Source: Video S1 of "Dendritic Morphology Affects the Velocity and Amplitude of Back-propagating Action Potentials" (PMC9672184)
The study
The authors culture hippocampal neurons from newborn C57BL/6J mice and use all-optical electrophysiology to measure the timing and size of action potentials in the soma and several dendrites of one cell at once, and compare these with dendrite shape.

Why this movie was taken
It demonstrates the recording method on a single neuron expressing Optopatch2, which combines CheRiff (a channelrhodopsin; 488-nm pulses of about 2 ms at 5 Hz trigger action potentials) and QuasAr2 (a near-infrared voltage indicator excited at 639 nm). Synaptic blockers are present; recordings are at room temperature. Raw frames, about 2 ms apart, are averaged over many action potentials and interpolated to sub-millisecond steps, so this is a reconstructed average event. One panel: greyscale neuron with a red overlay. The paper does not define the overlay; it probably marks the computed action potential signal or its timing. The printed clock runs from 0 to 1.5 ms. No scale bar is visible.

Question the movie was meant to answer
Where and when does the action potential signal appear across the neuron?

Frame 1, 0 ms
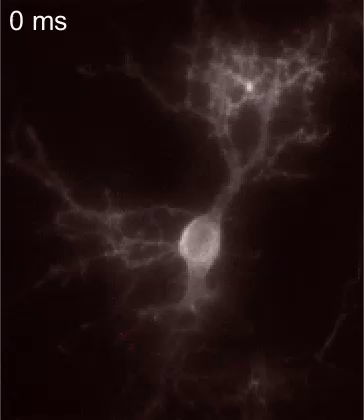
This cultured mouse hippocampal neuron carries its own trigger and voltmeter. Its soma gives rise to one thick, apical-like dendrite that forks into a dense tuft, several thinner dendrites along one flank, and a stout process at the base that soon divides. A blue pulse opens CheRiff, cations enter, and the membrane depolarises until voltage-gated sodium channels fire. QuasAr2 in the same membrane brightens with depolarisation. In hippocampal neurons generally, the spike starts in the axon initial segment, where sodium channels are dense, then runs down the axon and also back through the soma into the dendrites. That backward spread is slowed and weakened by branching, thin calibre and potassium channels, so its timing and size should depend on dendrite shape. With synaptic blockers present, network input should contribute little.

At clock 0 the neuron appears not yet to have spiked in this averaged event: soma, trunk and tuft show their anatomy without clear overlay. The only distinct overlay is a few specks beyond the basal process. They could be the earliest signal in a thin neurite, possibly the axon, but the axon cannot be identified here and noise is equally plausible. The bright spot in the tuft is greyscale, so it probably reflects local protein accumulation or overlapping membrane rather than voltage.

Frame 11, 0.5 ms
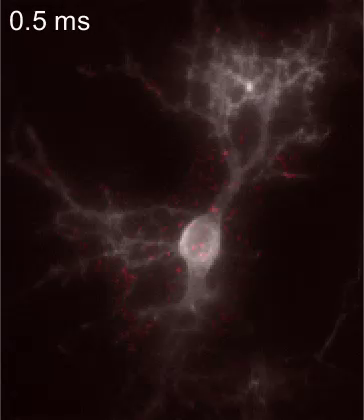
The soma is probably approaching the marked moment of its spike, which the overlay may show as a time rather than as a voltage. It carries no clear overlay until 0.4 ms, then at 0.5 ms gains a small cluster of specks, with another where the apical trunk leaves it. A compact cell body should be almost isopotential, so this cluster is unlikely to be membrane that fires ahead of the rest; slightly early timing estimates in some pixels are likelier. Most of the soma, trunk and tuft has yet to follow.

The specks beyond the basal process persist and spread before the soma joins, which would suit early firing in an axon. But isolated patches also appear early on a thin outlying dendrite, from about 0.15 ms, and on a side branch of the apical tree, from about 0.35 ms, ahead of the trunk that connects them to the soma. A spike travelling outward would not skip the trunk. CheRiff could depolarise these branches directly, but many specks lie off any visible process, so timing errors in dim membrane are likelier. No site of initiation or direction of spread can yet be read.

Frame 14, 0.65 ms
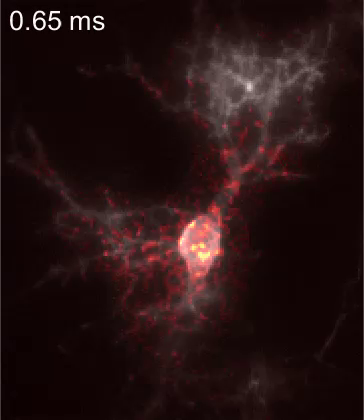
The marked moment of the spike is now arriving in the soma and the proximal dendrites together. The first somatic cluster strengthens and others join it until overlay covers most of the cell body by 0.65 ms. The base of the apical trunk strengthens at 0.55 ms, no later than the soma, and signal then fills in patchily up to the fork by 0.6 to 0.65 ms. The flank dendrites and the top of the basal process also gain signal near the soma, while most of the tuft remains unmarked. Regenerative opening of sodium channels would carry the soma and its thick proximal dendrites up almost as one compartment, with thinner distal branches charging later. That fits backpropagation, but no lag between soma and trunk is visible, so direction cannot be read here.

The earlier patches persist and mostly strengthen. In an averaged, interpolated event each point changes smoothly over several frames, so a wrongly timed patch would persist too and this does not make them real. Specks also multiply in the dark space around the soma, so blurred somatic light may add to the nearby dendritic signal. The axon and initiation site remain unidentified.

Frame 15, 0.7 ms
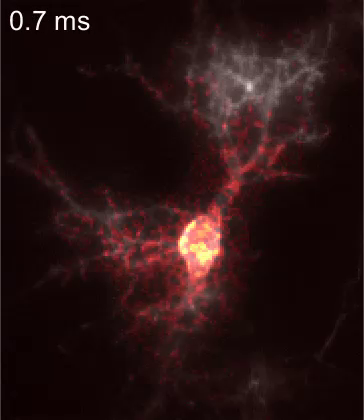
The soma is being marked rapidly, and the proximal dendrites with it. In the cell body, the strongest signal grows from the clusters already present in its lower half and along its flank-side edge. The soma should be nearly isopotential and is unlikely to hold separate voltage patches, so these are probably places given slightly earlier times than their neighbours, helped along the edge by brighter membrane.

The apical trunk and the first branches beyond its fork become more continuously marked, as do the roots of the flank dendrites and the upper basal process. These regions mostly strengthen in place, with no sharp front moving outward. That suits current spreading quickly along thick dendrites, whose own sodium channels probably help. A short stretch of trunk just above the soma stays weak although the trunk beyond it is marked; a spike cannot skip it, so this gap is probably mistimed or poorly measured membrane. Most of the tuft remains unmarked, so its spike is later or below detection.

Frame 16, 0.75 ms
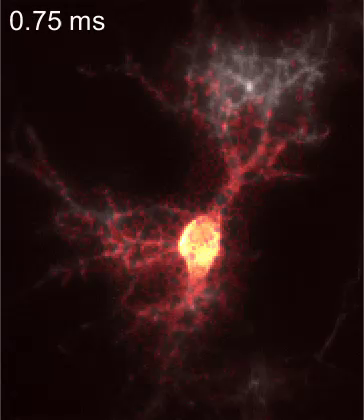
The marked moment of the spike has now reached almost the whole soma. The separate strong patches in the cell body have merged within 0.05 ms, leaving only its upper centre weaker. This supports a nearly isopotential soma whose parts differ only by several hundredths of a millisecond in estimated time. The upper centre is also dimmer in the greyscale image, and the rim, where plasma membrane is seen edge-on, is brighter. Overlay strength seems to follow membrane brightness, so neither region need differ in voltage.

The proximal dendrites are being marked with the soma: the upper basal process is now covered almost continuously towards its division, the flank dendrites fill in near the cell body, and the branches beyond the apical fork strengthen. Signal also gains at the base of the tuft, so depolarisation is probably reaching its first branches while most of the tuft remains unmarked. The weaker dendritic signal need not mean a smaller spike, because thin processes contribute less indicator membrane to each point. The trunk gap narrows but persists, still best explained as mistimed or poorly measured membrane.

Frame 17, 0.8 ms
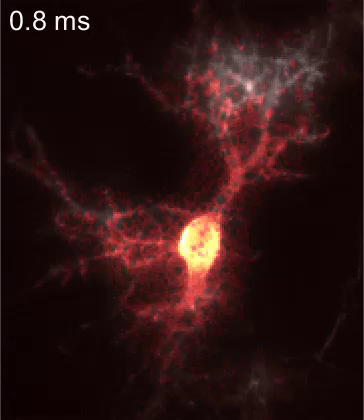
The soma is now at its most evenly marked, while the distal dendrites are still to be reached. Its weaker upper centre has caught up, leaving near-uniform strong signal with scattered weaker points, as expected of an almost isopotential cell body. Those points probably reflect differences in fitted timing, and do not show that potassium current is repolarising the membrane. Whether the soma is near its voltage peak cannot be told, because overlay strength follows membrane brightness.

The change is now most informative in the dendrites. The tuft's lower branches and its flank-side edge strengthen in patches, and the uppermost flank dendrite becomes a more continuous line back to the soma. The basal process is also more evenly marked to its division. The proximal tuft is now as patchily marked as the soma was at about 0.6 ms, so it appears to trail the soma by about 0.2 ms, which fits backpropagation. The outer tuft remains largely unmarked despite visible membrane, so its spike is probably later, though weak signal in thin membrane could also hide it. The trunk gap persists.

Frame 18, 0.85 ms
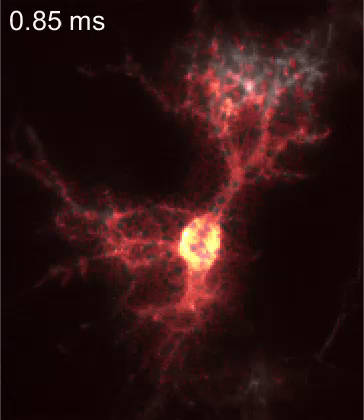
The soma has begun to leave the marked moment while the apical tuft is still being recruited. Scattered points inside the cell body weaken, and the middle of the apical trunk and the upper basal process dim along with it. Meanwhile the tuft's flank-side branches strengthen and join up, and the side branch beyond the fork fills towards its tip. This opposite change supports spread from the soma and proximal dendrites to the distal ones, with the tuft lagging by about 0.2 ms.

The somatic fading need not be repolarisation. A room-temperature spike usually lasts over a millisecond, and related Optopatch movies show each point as a brief flash when the spike reaches a chosen phase. The parts of the soma that fade early tend to be those that lit early, as expected of brief flashes of equal length with slightly scattered timing. The upper centre, where membrane is dimmer, both lights late and fades early, which suits weaker signal rather than a different voltage.

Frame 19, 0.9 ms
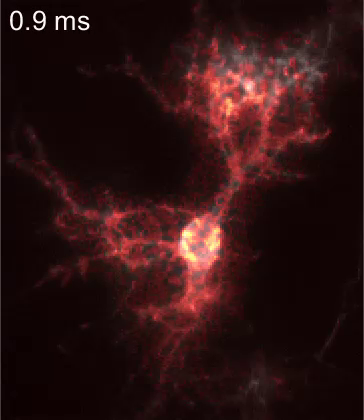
The spike's marked moment is now passing out of the soma while the distal dendrites are still gaining it. Fading spreads through the cell body, including its lower part, which was strongly marked earlier, leaving bright patches mainly along the sides. The middle of the apical trunk has lost almost half of its signal and the upper basal process almost a third, so the thick proximal membrane leaves together with the soma, as nearly one electrical compartment would.

The tuft keeps strengthening: its flank-side branches join more continuously towards the centre, the opposite branch fills further outward, and new patches appear in the outer tuft. The outer flank dendrite and the branches below the basal division also become a little clearer. This suits a backpropagating spike delayed by charging thin, branched membrane. Strong signal in the trunk and upper basal process lasts only about 0.25 to 0.3 ms. QuasAr2's own main response takes about 1 ms to rise or fall in other measurements [PMC8423911], so the overlay cannot be its raw voltage signal and is better read as a marker of spike timing.

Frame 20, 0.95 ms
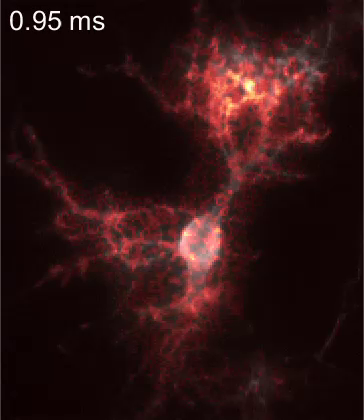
The spike's timing signal has now shifted from the soma to the middle of the apical tuft. The cell body loses most of its overlay within 0.05 ms, keeping only scattered bright points, while the central tuft branches become the strongest region. The trunk below the fork and the top of the basal process clear together with the soma, and the flank dendrites near the cell body fade too, while outer branches stay marked. Soma and thick proximal dendrites thus behave almost as one compartment, and the loss moves outward from there. That is good evidence for backpropagation, with the central tuft trailing by roughly 0.25 ms.

Such fast somatic loss further favours a timing marker, since potassium current could hardly repolarise the soma so quickly at room temperature. The bright tuft spot now carries overlay as well, so it is probably this neuron's responsive membrane. Overlay strength follows greyscale brightness across the arbor, so its brilliance probably reflects abundant QuasAr2 or overlapping branches rather than a larger spike. The farthest tuft remains patchy.

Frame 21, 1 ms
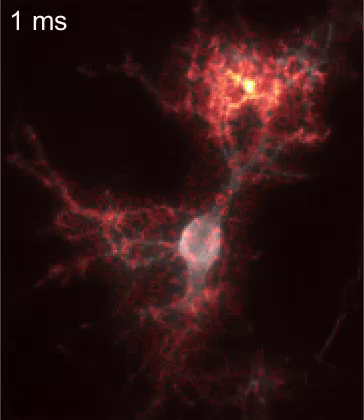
The spike's timing signal has almost left the soma and is now moving off the first dendritic branches, while the central tuft is at its strongest so far. The cell body keeps only faint remnants along its sides, and the upper basal process and most of the apical trunk have largely cleared with it. The fork and the first branches beyond it fade next, whereas the central tuft brightens further and its far-side branches gain new patches. The trailing edge has thus moved from soma to fork within about 0.05 ms, supporting backpropagation along a thick, low-resistance trunk with slower charging of the branched tuft membrane.

The flank dendrites show the same order more weakly: segments near the soma fade while outer stretches hold. A few trunk patches outlast both the soma and the fork, and the largest sits where the trunk gap was earlier. The same membrane was unmarked while its neighbours lit and is lit now that they have cleared; a spike cannot linger there alone, so its timing was probably estimated too late. The cleared soma is probably still depolarised, because the overlay seems to mark a phase of the spike rather than its voltage.

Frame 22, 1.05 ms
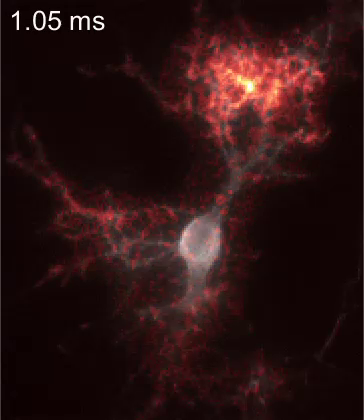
The spike's timing signal is now moving through the tuft itself, from its lower, flank-side branches towards its upper and far-side ones. The branches nearest the fork and along the flank-side edge, among the first in the tuft to be marked, begin to fade, while the upper centre and far side strengthen and join up. Branches of one tuft therefore seem to reach the same spike phase at slightly different times, probably because path length, calibre and branching set how fast each charges. The shift is small, so the order is clearer than any exact delay.

The soma and the basal process down to its division are almost clear, and the arbor beyond that division dims too, ahead of the central tuft. Basal branches may therefore be electrically closer to the soma, although their weak signal makes this tentative. The leftover trunk patches barely change, as expected of mistimed pixels.

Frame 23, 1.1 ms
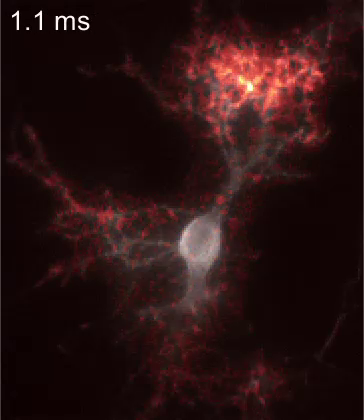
The spike's timing signal is leaving the lower tuft and now sits mainly in its upper and far-side branches. The flank-side and lower branches lose overlay until their greyscale membrane shows through. The central branches, strongest until now, begin to weaken around the persistent bright spot, while the far-side branches hold or brighten slightly. The trailing edge has thus moved from the fork into mid-tuft, extending the soma-to-tip order of backpropagation.

Timing alone cannot show whether dendritic sodium channels regenerate the spike here or it spreads passively, since both would produce a lag. Amplitude would help separate them, but a timing marker does not report it.

The soma is essentially clear. Around the basal division the signal keeps fading, while the farthest basal branches and outer flank dendrite hold theirs better. My suggestion that basal branches lead the tuft therefore fits only their nearer parts, and the weak distal patches could still be mistimed pixels.

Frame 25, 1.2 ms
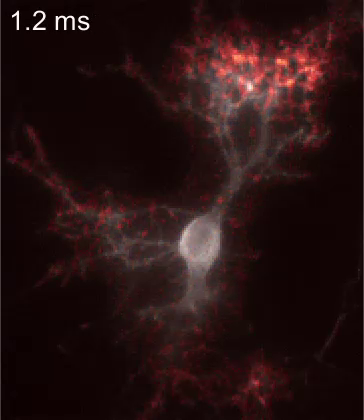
The spike's timing signal is leaving the central tuft, so even much of the apical arbor has now passed the marked phase. Lower and flank-side tuft branches clear to bare greyscale membrane, and the bright central spot loses most of its overlay. Upper and far-side patches hold best, and faint arbor beyond the far edge of the tuft is only now being recruited. The upper and far-side tuft trails the soma by roughly 0.3 ms, probably because current reaching it must charge more branched, thin membrane. Slower-rising, filtered spikes could also reach the chosen phase later, so lag need not equal travel time alone.

Elsewhere the farthest stretches again outlast the nearer ones. Flank dendrites fade more near the soma than at their tips, and a distal basal cluster brightens by nearly half since 1.1 ms while the arbor nearer the division dims. A rise this late is hard to explain as leftover signal and makes real distal delay likelier than I allowed, although this cluster's link to the soma is unclear. The late trunk patches weaken too, and mistimed membrane remains their best explanation.

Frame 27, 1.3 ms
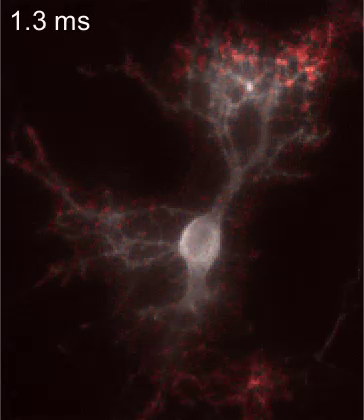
The spike's timing signal is now confined mainly to the outermost apical tuft and the farthest basal cluster, so the marked phase has passed through nearly all of the arbor nearer the soma. The central branches lose overlay steadily until the bright spot and its neighbours are bare membrane, while patches on the upper rim and far side dim but persist. The trailing edge has therefore kept moving towards the tips, and the outermost far-side branches lag the soma by roughly 0.45 ms.

The soma cleared within about 0.15 ms, yet the tuft has been clearing for more than 0.25 ms. Each stretch of tuft flashes about as briefly as the trunk did, so the long clearing comes from branches reaching the marked phase at staggered times, probably set by path length, calibre and branching; noisier timing in dim, thin membrane widens that spread too.

The flank dendrites keep faint signal mostly at their outer stretches, and the distal basal cluster is at its strongest, about 0.5 ms behind the soma, fitting late distal arrival. The leftover trunk patches are almost gone.

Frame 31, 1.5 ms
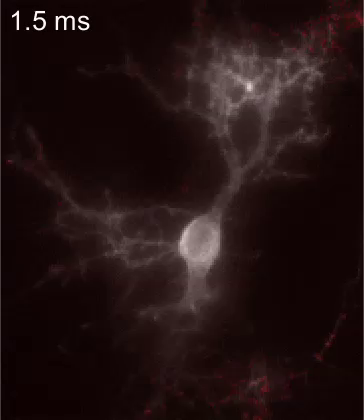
The spike's timing signal has now run out of nearly the whole neuron, so soma and visible dendrites have passed the marked phase, though not necessarily returned to rest. The upper and far-side tuft fades steadily to bare membrane, leaving signal mainly in the faint arbor beyond its far edge, about 0.6 ms behind the soma. The distal basal cluster fades after its late peak and, with the outermost flank dendrite, keeps sparse specks. The order from soma and proximal dendrites to tips supports backpropagation, while the axon and initiation site stay unresolved.

A thin, isolated neurite beyond the basal side gains faint signal from about 1.35 ms and is marked in patches along its length by 1.5 ms. It could be a remote axon segment or another cell's process, since no link to this soma is visible; poorly fitted timing in dim membrane is also possible.

Faint signal in the trunk, flank dendrites and lower tuft vanishes together in the last 0.05 ms. That is what video-compression residue would do, so those faint tails should not be read as a lingering spike.

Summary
This cultured hippocampal neuron fires when blue light opens CheRiff and the depolarisation recruits voltage-gated sodium channels; QuasAr2 reports the membrane voltage. The movie reconstructs one average spike. The overlay almost certainly marks when each point passes a chosen spike phase: almost every part of the neuron flashes for the same 0.25 ms or so, far shorter than QuasAr2's own response of about 1 ms [PMC8423911], and flash strength follows membrane brightness. Overlay strength therefore says nothing about spike size.

Somatic signal begins as specks at 0.5 ms, is strongest near 0.75 to 0.8 ms and is nearly gone by 1 ms. The apical trunk and upper basal process flash together with the soma, the fork about 0.05 ms later. The lower and flank-side tuft follows at about 0.95 ms, the central tuft at about 1.03 ms, the upper and far-side branches at about 1.1 ms and the outermost far side near 1.25 ms. By 1.5 ms only faint arbor beyond the tuft, distal flank and basal specks, and an isolated neurite remain marked; these change little more before the file ends at 2 ms. This order suits a spike backpropagating from soma to dendrites, slowed as current charges thin, branched membrane. Recovery to rest was not seen.

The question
The movie partly answers it. The signal appears across soma, trunk, tuft, flank dendrites and basal arbor, in a clear order from soma and proximal dendrites to tips. At 0.75 ms the soma is strong while most of the tuft is bare; at 0.9 ms they overlap; at 1.1 ms the soma is clear and the tuft strong; at 1.5 ms only distal remnants persist. The central tuft trails the soma by roughly 0.25 ms, the upper and far-side tuft by 0.3 ms, and the farthest arbor by about 0.6 ms. These delays are far below the raw frame interval, so they depend on averaging and fitting. Soma and trunk cannot be separated in time. The initiation site, axon, spike amplitude and regenerative or passive spread remain unresolved.

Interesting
1. The tuft's branches pass the marked phase in sequence, flank side first and far side last (0.95 to 1.25 ms). Path length, calibre or sodium channel density could set this order. I am confident in the order, less in the delays. A cable model of the traced cell, plus local tetrodotoxin, would separate geometry from channels.

2. Delay grows with distance from the soma in every arm: flank dendrites run from about 0.8 ms at their roots to nearly 1.2 ms at their tips, and the basal arbor from 0.8 to over 1.05 ms. A distal basal cluster peaks only at 1.25 to 1.3 ms. Lag may therefore scale with electrical distance throughout, though weak signal could bias timing and the cluster's link to this cell is unclear. Plotting fitted delay against path length, with errors from resampled spikes, would test this.

3. Specks beyond the basal process precede the soma (from 0 ms), and an isolated neurite gains signal only from about 1.35 ms. They could be axon near initiation and remote axon, but confidence is low. Timing scatter grows as membrane dims, early patches lie mostly on dim membrane, and even a bright trunk segment flashes about 0.25 ms late. Noise or another cell is therefore plausible. Ankyrin-G labelling, sparse expression and CheRiff light confined to the soma would help.

